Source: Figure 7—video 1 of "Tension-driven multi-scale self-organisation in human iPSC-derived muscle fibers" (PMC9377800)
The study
The authors differentiate human induced pluripotent stem cells into skeletal muscle cells on flat, unpatterned Matrigel-coated dishes, and study how the cells and their contractile structures become organised. They sort the cells by morphology into four categories: myotube, immature, transitional and mature myofiber.

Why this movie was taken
Cutting a cell with a laser is a way to probe its mechanical tension. Four live examples are stacked and labelled, from top to bottom: myotube, immature, transitional, mature. The top two express mKate2-α-actinin2 (endogenously tagged), the bottom two GFP-titin; both are sarcomere proteins, shown in greyscale. A near-infrared femtosecond laser is swept along a 5–10 µm line perpendicular to the fiber to cut the whole cell. Spinning-disc imaging, 100x objective, one frame per 100 ms; printed clocks run from 0 to 5.9 s. The cut site and moment are not marked. The printed scale bar is 10 µm (the video caption says 100 µm).

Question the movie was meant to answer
How does each category of cell respond to being cut, and do the categories differ?

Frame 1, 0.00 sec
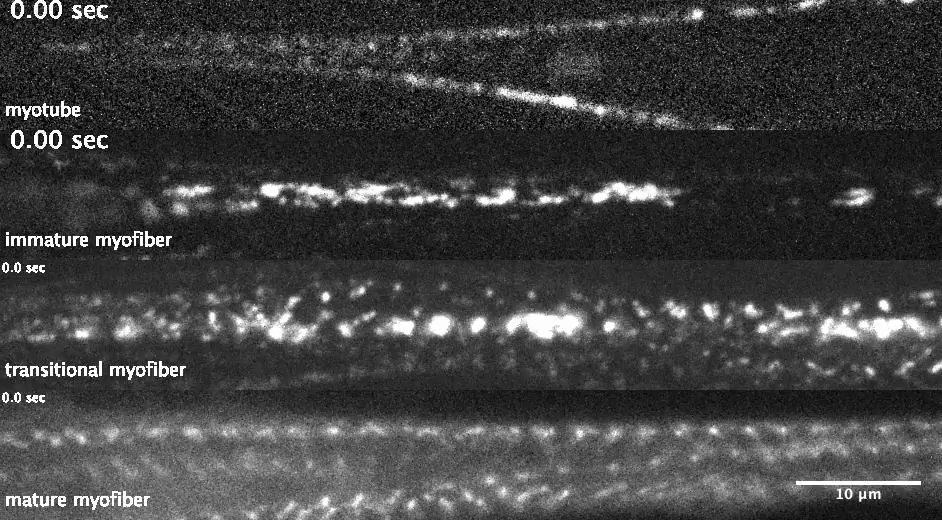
These are multinucleated muscle cells made from human iPSCs, building the contractile apparatus that lets muscle pull. In a sarcomere, α-actinin-2 crosslinks actin filaments at the Z-disc, and titin spans from Z-disc to M-band as an elastic link to myosin. Sarcomeres joined end to end form myofibrils, which carry tension along the fiber to its attachments. Cutting across the cell breaks that path: a tensed cell should spring back from the cut, at a speed and distance set by its stored tension, elasticity and internal drag.

The four cells differ in how far this chain is assembled. The myotube holds α-actinin in two thin, finely beaded strands that diverge, with no clear sarcomere spacing. The immature fiber has gathered it into bright, elongated clumps, probably immature fibrils, with a stretch of little signal before the next clump. In the transitional fiber, titin forms irregular clusters alongside short runs of spaced spots. The mature fiber carries a regular titin row along its edge, repeating about every 2.7 µm, a plausible sarcomere length that favours the printed 10 µm bar.

No cell shows a clear cut or recoil yet; the gap in the immature fiber may simply lack α-actinin. Tension itself cannot be read from a still frame.

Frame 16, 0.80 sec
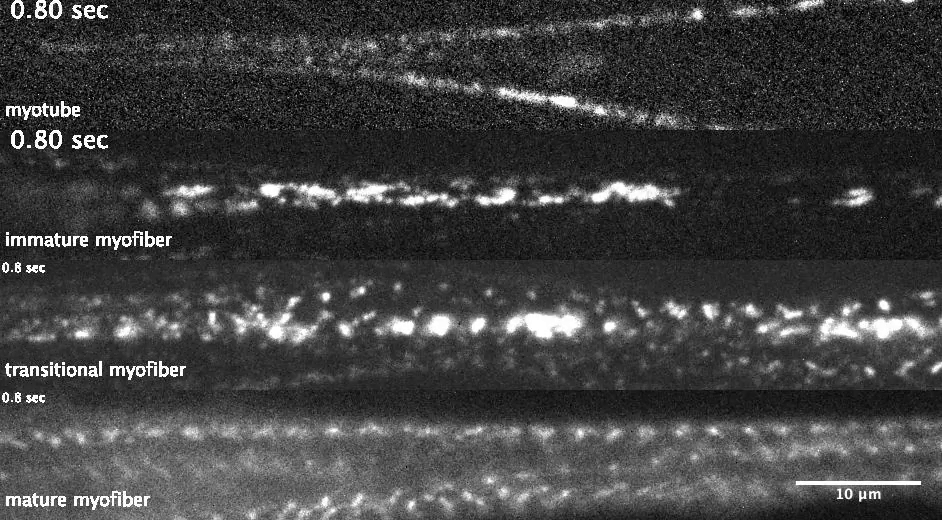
All four cells hold still over these 0.8 s: the α-actinin-2 strands and clumps and the titin spots keep their positions and spacing, with no displacement beyond frame-to-frame noise. No fiber twitches either. A spontaneous contraction would pull neighbouring sarcomeres together within a few hundred milliseconds, yet the mature fiber's titin row keeps its repeat. This does not mean the cells are slack. A fiber anchored at both ends can carry steady tension without moving, because the pull along its myofibrils is balanced by its attachments.

In the immature fiber, the α-actinin-poor stretch neither widens nor loses its edges, which supports its being a pre-existing gap rather than a fresh cut springing open. Most likely the laser has not yet cut any of the cells, making this the resting baseline against which recoil can be judged, but an unmarked cut that released little tension cannot be excluded.

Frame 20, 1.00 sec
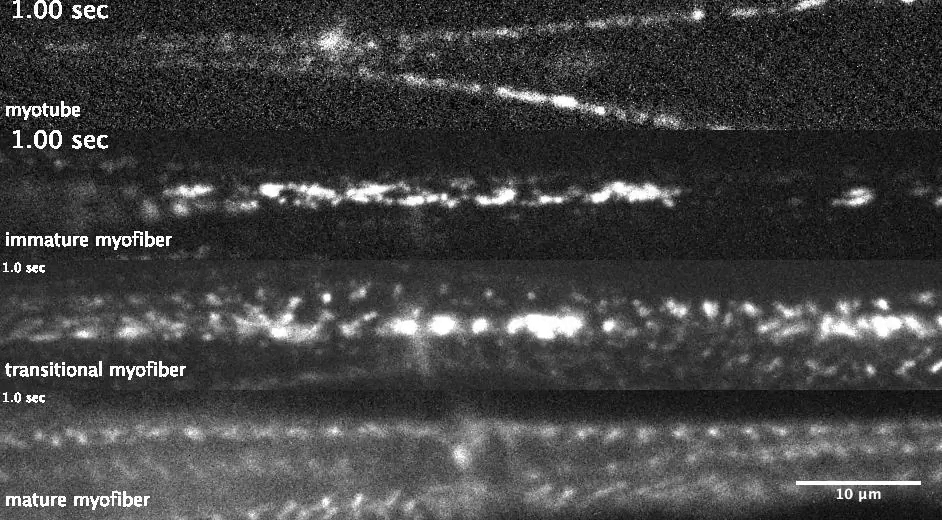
The laser has probably just reached all four cells. The mature fiber is hit first: a local glow appears at one side of it by 0.90 s, and by 1.00 s the signal has moved across the fiber while titin is lost where it began, as expected of a sweep lasting more than one frame. The other three develop a localized signal between 0.90 and 1.00 s: a glow where the myotube's strands converge, a faint cross-fiber streak beside the immature bundle, and a clearer one through the transitional fiber. Sarcomeric proteins could not assemble there within 100 ms, so this is probably laser-induced emission or damaged material, not a gathering of α-actinin-2 or titin.

No cell has clearly recoiled yet. The myotube strands and immature clumps hold their places, so the α-actinin network is not visibly severed. The transitional fiber's titin spots look smeared, especially on one side of the streak, which may be the first movement or a focus shift. In the mature fiber the titin rows keep their repeat away from the hit, so damage is still local. The sweeps are probably unfinished, so tension cannot yet be compared.

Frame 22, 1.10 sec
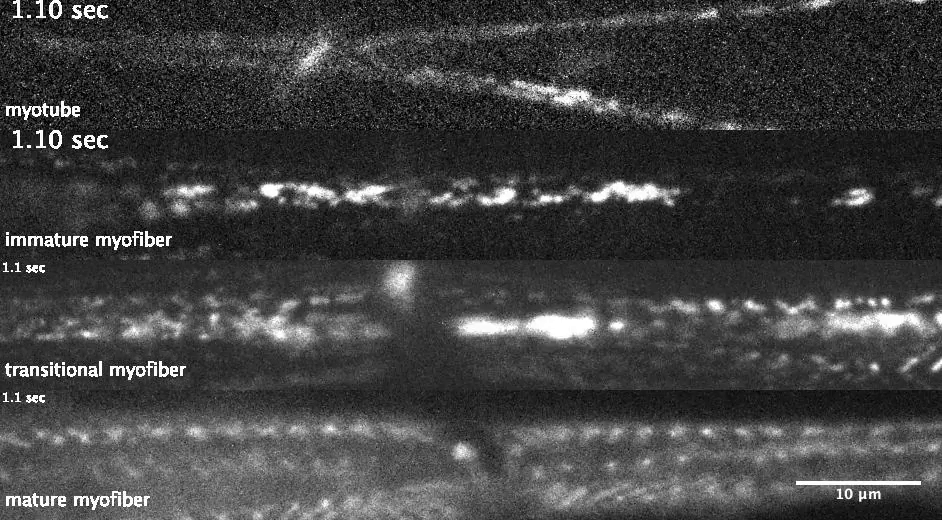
The cut now tests each cell's tension, and the responses differ. The transitional fiber parts within 100 ms, leaving a titin-free gap of about 5 µm. Its titin clusters smear along the fiber axis beside the cut. On the better-resolved side, those next to the cut crowd together while those farther away retract by less than 1 µm, as expected if released tension is resisted by drag and attachments. This also favours movement over defocus as the cause of the earlier smear.

The myotube's α-actinin-2 beads slide and blur by nearly 1 µm away from a streak across the strands, so this cell probably carried tension too, without regular sarcomeres. The immature fiber loses α-actinin-2 signal at the cut, but its neighbouring clumps stay put: local ablation or bleaching without visible recoil, perhaps because the cut is incomplete.

The mature fiber opens a narrower dark slit, of about 2 µm, yet its titin rows move the wrong way for recoil: they shift toward the wound from both sides, by about 0.3 µm on one and 0.6-0.7 µm on the other. Released tension alone would carry them away. The sarcomeres near the wound are therefore probably shortening actively and pulling their neighbours in, which the titin signal alone cannot prove.

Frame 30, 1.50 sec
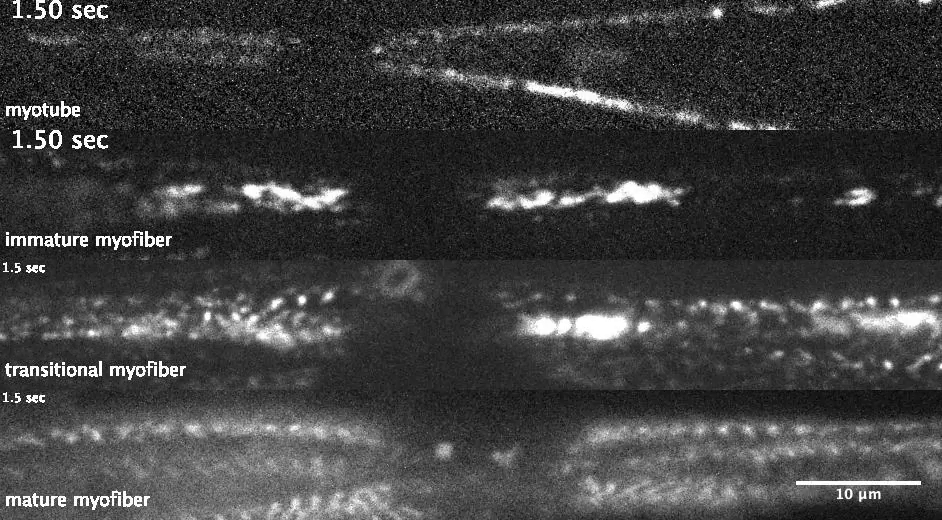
All four cells now open at the cut, but not in the same way. The transitional fiber nearly doubles its gap to about 10 µm by 1.20 s, then slows, reaching 13 µm, like elastic recoil damped by drag. The myotube opens least, to roughly 6 µm, and its farther beads make most of their move within 100-200 ms, again like recoil. The immature and mature fibers instead widen almost steadily, by about 2 µm every 100 ms, to 11 and 15 µm; a more slowly completed cut or a sustained active pull could both explain this.

The mature fiber points to an active pull. While the ends beside its wound retract, titin rows 25-35 µm away travel toward the wound, by about 1.4 µm on one side and almost 3 µm on the other. Sarcomeres between them close up, some to about 2 µm, drawing in tissue from both directions. Passive recoil would lower the pull on the distant rows, whereas local contraction would raise it. Calcium entering the wound is a likely trigger, though neither marker reports calcium. The immature fiber shows no such inward motion: its α-actinin-2 clumps bunch up near the cut while its distant clump barely moves, which elastic recoil or contraction could produce.

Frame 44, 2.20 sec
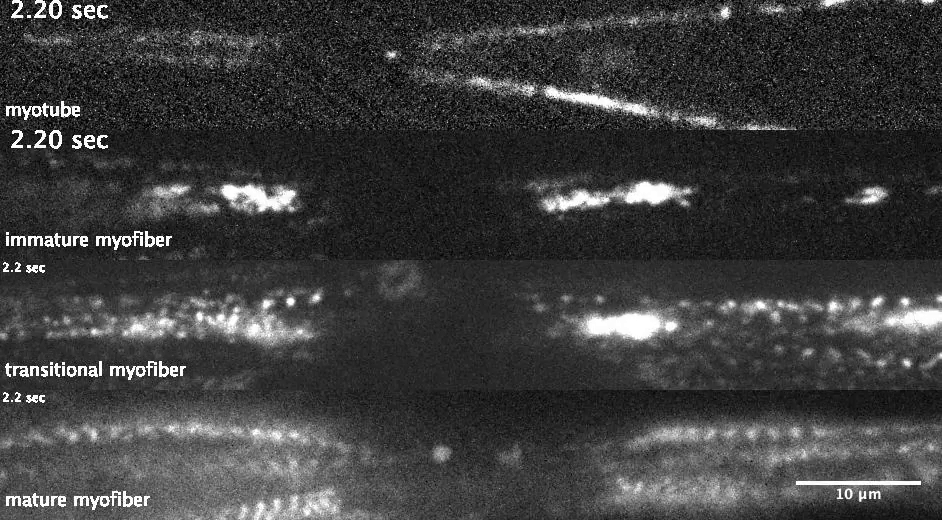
All four cells keep retracting, so the pull was not spent in the first recoil. The myotube still opens least, from about 6 to 9-11 µm, in a slow creep. One α-actinin-2 bead lags behind its strands, as if still attached. The immature and mature fibers open most, to about 19 and 24 µm, although the immature one is slowing, to about 1 µm every 100 ms.

Shortening also spreads along the fibers: the immature fiber's distant clump has now moved about 1 µm. In the transitional fiber, separate titin clusters pack into one mass whose cut edge retracts about 5 µm, while peripheral titin spots shift only about 2 µm, suggesting myofibrils held unequally.

In the mature fiber, the distant titin rows stop moving toward the wound, and on one side begin to turn back, so the zone being shortened probably now extends past them. Titin spots near the cut sit roughly 1.6-1.8 µm apart. If these are whole sarcomeres, that is below typical slack length, so passive titin recoil alone seems insufficient and calcium-triggered contraction more likely. Two fragments stay almost still in the gap while both cut ends withdraw. Faint titin-bearing threads reach toward them from the ends, so they are probably held between opposing pulls by a thin uncut strand.

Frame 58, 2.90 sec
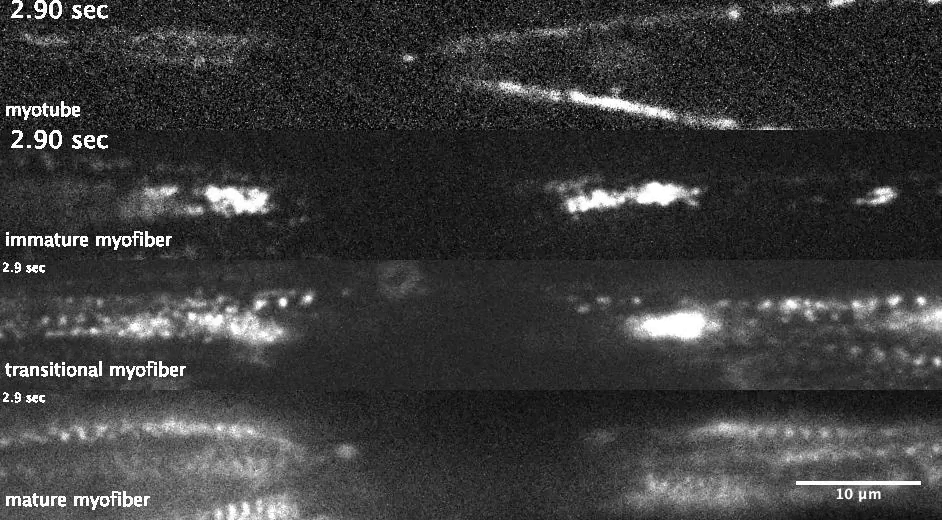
The mature fiber was still bridged across its wound until now. Two titin-bearing fragments hold nearly still until about 2.6 s, then fly apart by 2.8 s, each jumping about 5-6 µm toward its own side, as the thin strand holding them snaps. At least one titin row retracts faster over the same 200 ms, suggesting the bridge had been restraining it. The gap reaches about 31 µm.

The transitional fiber speeds up again. On one side its compact titin mass goes from about 0.5 to 0.7 µm every 100 ms at around 2.2 s, and peripheral spots go from about 0.3 to 0.4-0.55, with the whole segment moving by 2.5-4 µm. A recoil that is merely relaxing can only slow down, so either contraction is building farther along or an attachment that held this segment has let go. The opposite side shows no matching jump, which argues against a bridge across the wound breaking here too. The gap widens to roughly 27 µm.

The other two show no step. The immature fiber slows to about 0.6 µm every 100 ms and opens to about 23 µm. The myotube keeps creeping to about 14 µm; its stray α-actinin-2 bead follows its strands but lags.

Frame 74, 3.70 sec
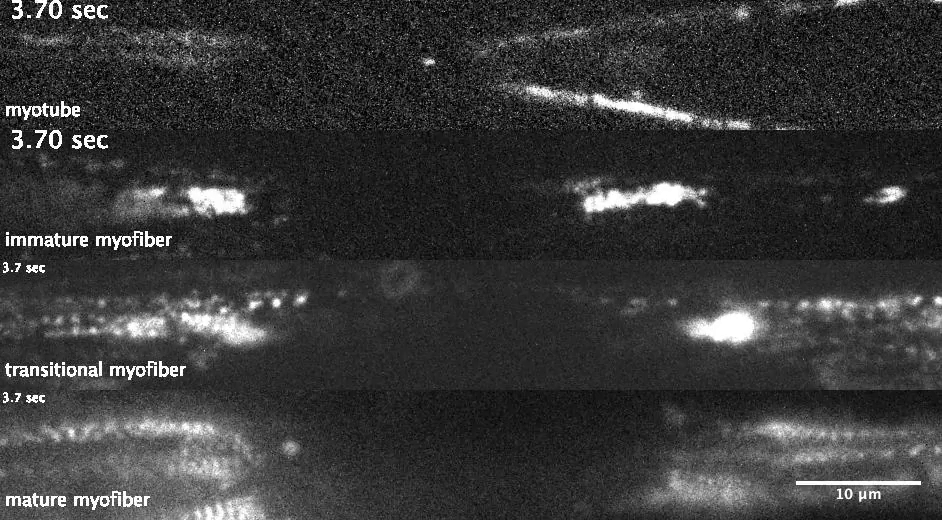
Retraction is now a slow, sustained shortening in all four cells, more like contraction working against drag and attachments than a leftover elastic snap. The mature fiber's gap reaches about 38 µm. Its two fragments travel another 4–6 µm, far slower than when their bridge broke, and the better-tracked one gains on its titin row, so it is probably still tethered to that end. Mature titin spots lie only about 1.2 µm apart. If each repeat is a whole sarcomere, that is shorter than a myosin filament, suggesting hypercontraction; calcium entry could drive it, but is not measured here.

The transitional gap grows to about 33 µm, mostly from one side: the compact titin mass moves about 4 µm and rounds up, nearby peripheral spots about 3 µm, but the opposite end barely 1 µm, suggesting firmer anchorage or a spent pull there. The immature fiber slows to about 0.4 µm every 100 ms (27 µm), its clump still compacting. The myotube creeps to about 16 µm, its lagging α-actinin-2 bead in tow.

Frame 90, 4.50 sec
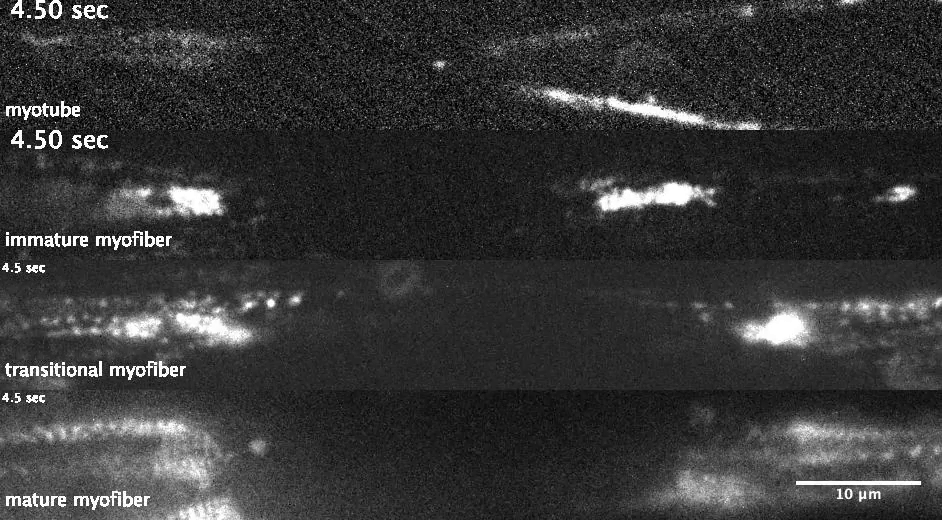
Shortening now happens increasingly away from the wound, and the segments beside it are mostly towed along. In the transitional fiber, the titin mass and nearby peripheral spots travel together by about 4.5 µm at a steady 0.5–0.6 µm every 100 ms, opening the gap to about 39 µm. A spent elastic recoil should be fading, so sustained contraction farther along is more likely. At the opposite end, the inner titin bundle retracts about 1.6 µm but peripheral spots only 0.4 µm, which favours firm peripheral anchorage over a spent pull.

The immature fiber opens to about 30 µm; its distant α-actinin-2 clump now moves about 1 µm, as far as the near one, with little further compaction. The mature gap reaches about 42 µm, but its fragments slow to about 2.5 µm of travel, close to the titin rows' 2–3 µm, as expected if still tethered. The myotube gains only about 1 µm, mostly from one side, so its pull is probably nearly balanced by drag and attachments.

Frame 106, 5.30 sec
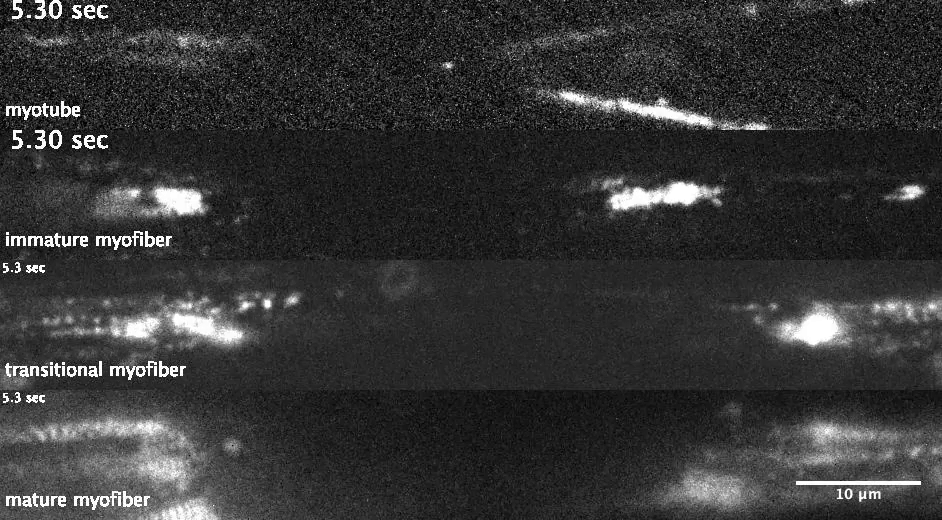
Retraction is losing speed in all four cells, as expected when a remaining pull approaches balance with growing resistance. Very short sarcomeres generate less force as their filaments crowd, which could contribute. The transitional fiber shows this best: its titin mass slows from 0.5-0.6 to about 0.35 µm every 100 ms, so the steady pull farther along is now weakening. Nearby peripheral spots move about 3.5 µm but the row farther out only 2.3 µm, suggesting that shortening, not just towing, continues between them. The opposite end hardly moves, consistent with firm anchorage; the gap is about 42 µm.

The mature fiber's focused titin rows retract about 1.5-2 µm and its fragments slightly over 2 µm, so they still appear tethered; a deeper, blurred titin mass stays put, suggesting unequal attachment. The immature gap reaches about 32 µm with slight compaction. The myotube opens by about 1 µm, almost entirely from one side, with its bead following, so it remains the least retracted.

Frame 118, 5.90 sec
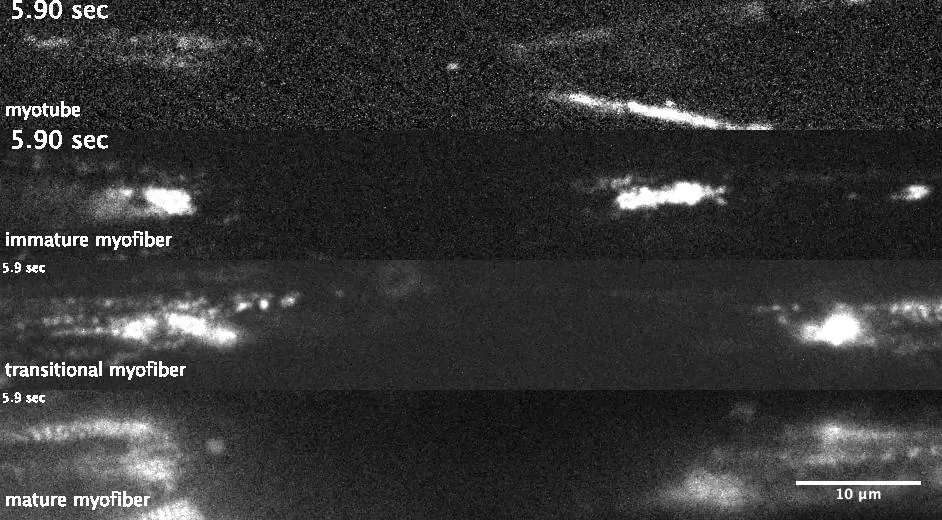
All four cells are still shortening as the movie ends, but more slowly, so the remaining pull is nearing balance with drag and attachments without reaching it. The transitional fiber's titin mass slows again, to about 0.3 µm every 100 ms. It travels about 1.7 µm, matched by peripheral spots and the farther row, so this segment is now mostly towed; the opposite end barely yields. The mature fiber's titin rows retract about 0.6-1 µm, and one fragment moves faster (about 1.2-1.4 µm), as if its tether is still shortening. The immature fiber opens to about 34 µm, and the myotube to about 19 µm.

Every category retracted, even without visible sarcomeres. The myotube retracted least; the transitional and mature fibers, with gaps above 40 µm, retracted most. More continuous myofibrils probably generate and transmit more pull. These late widths do not measure the tension stored before the cut, however: the mature fiber first drew distant sarcomeres toward its wound and the transitional fiber sped up midway, so contraction or loosening attachments set off by cutting probably contributed. One cell per category cannot establish a trend.

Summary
Muscle cells pull through actin-myosin chains that become organised into sarcomeres, with α-actinin-2 at Z-discs and titin as an elastic link. All four cells held still until the laser arrived, as cells in balance with their anchorage would. Probable laser damage appeared in the mature fiber at 0.9 s and in the others by 1.0 s. By 1.1 s the transitional fiber had split and the myotube's strands had slid away from the cut, the immature fiber had not moved, and the mature fiber's titin rows were moving toward the wound. By 1.5 s all four gaps were open, but distant mature rows had been drawn 1.4-3 µm inward, a sign of active shortening near the wound rather than recoil alone.

Retraction then slowed overall but continued to 5.9 s, with two interruptions: one side of the transitional fiber sped up at about 2.2 s, and a residual bridge in the mature fiber broke at 2.6-2.8 s. α-Actinin-2 clumps and titin clusters bunched near the wounds, and shortening spread outward, towing the cut ends. Final gaps were roughly 19 µm (myotube), 34 µm (immature) and over 40 µm (transitional and mature).

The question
Every category retracts from the cut. The fast, decelerating start in the myotube and transitional fiber (1.10-1.50 s) fits release of stored tension, including in a myotube without visible sarcomeres. The immature fiber opens steadily from 1.2 s, which fits tension but does not exclude contraction. The mature fiber's inward-moving rows (1.10-1.50 s) mean its opening mixes contraction with any recoil. The authors' companion movie of fibers contracting during ablation shows similar inward motion in a transitional fiber.

Whether categories differ is answered only partly. The myotube opens least, the immature fiber more, and the transitional and mature fibers most (4.50-5.90 s), but initial speed does not follow that order: the transitional fiber opens fastest at 1.10 s. One cell per category, two reporters, uneven cuts, a surviving bridge, and unknown anchorage and drag prevent ranking tension.

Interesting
1. In the mature fiber, distant titin rows first move toward the wound, and titin spots close from about 2.7 µm to 1.2 µm apart by 3.7 s. This suggests contraction starting near the wound and ending in hypercontraction. I am confident of the motion, less of its cause. In other work, membrane damage that lets calcium in is thought to hypercontract muscle cells (PMC10499977). Calcium imaging, calcium-free medium and myosin inhibition during cutting would test it.

2. The myotube's sparse α-actinin-2 strands retract without visible sarcomeres, so tension may precede sarcomere order. I am fairly confident of the retraction; its source is unknown. Cut Drosophila abdominal myotubes also recoil within a second, early in muscle assembly (PMC5399620). Separately inhibiting nonmuscle and muscle myosin, then measuring recoil in many cells, would distinguish sources.

3. One side of the transitional fiber speeds up at about 2.2 s and travels far, while the opposite end's peripheral spots almost stop by 4.50 s. Contraction building farther along, or an attachment letting go on one side, could explain this. I am confident of the asymmetry and fairly confident of the change in speed. Imaging vinculin or talin with titin, and cutting with myosin inhibited, would separate the two.

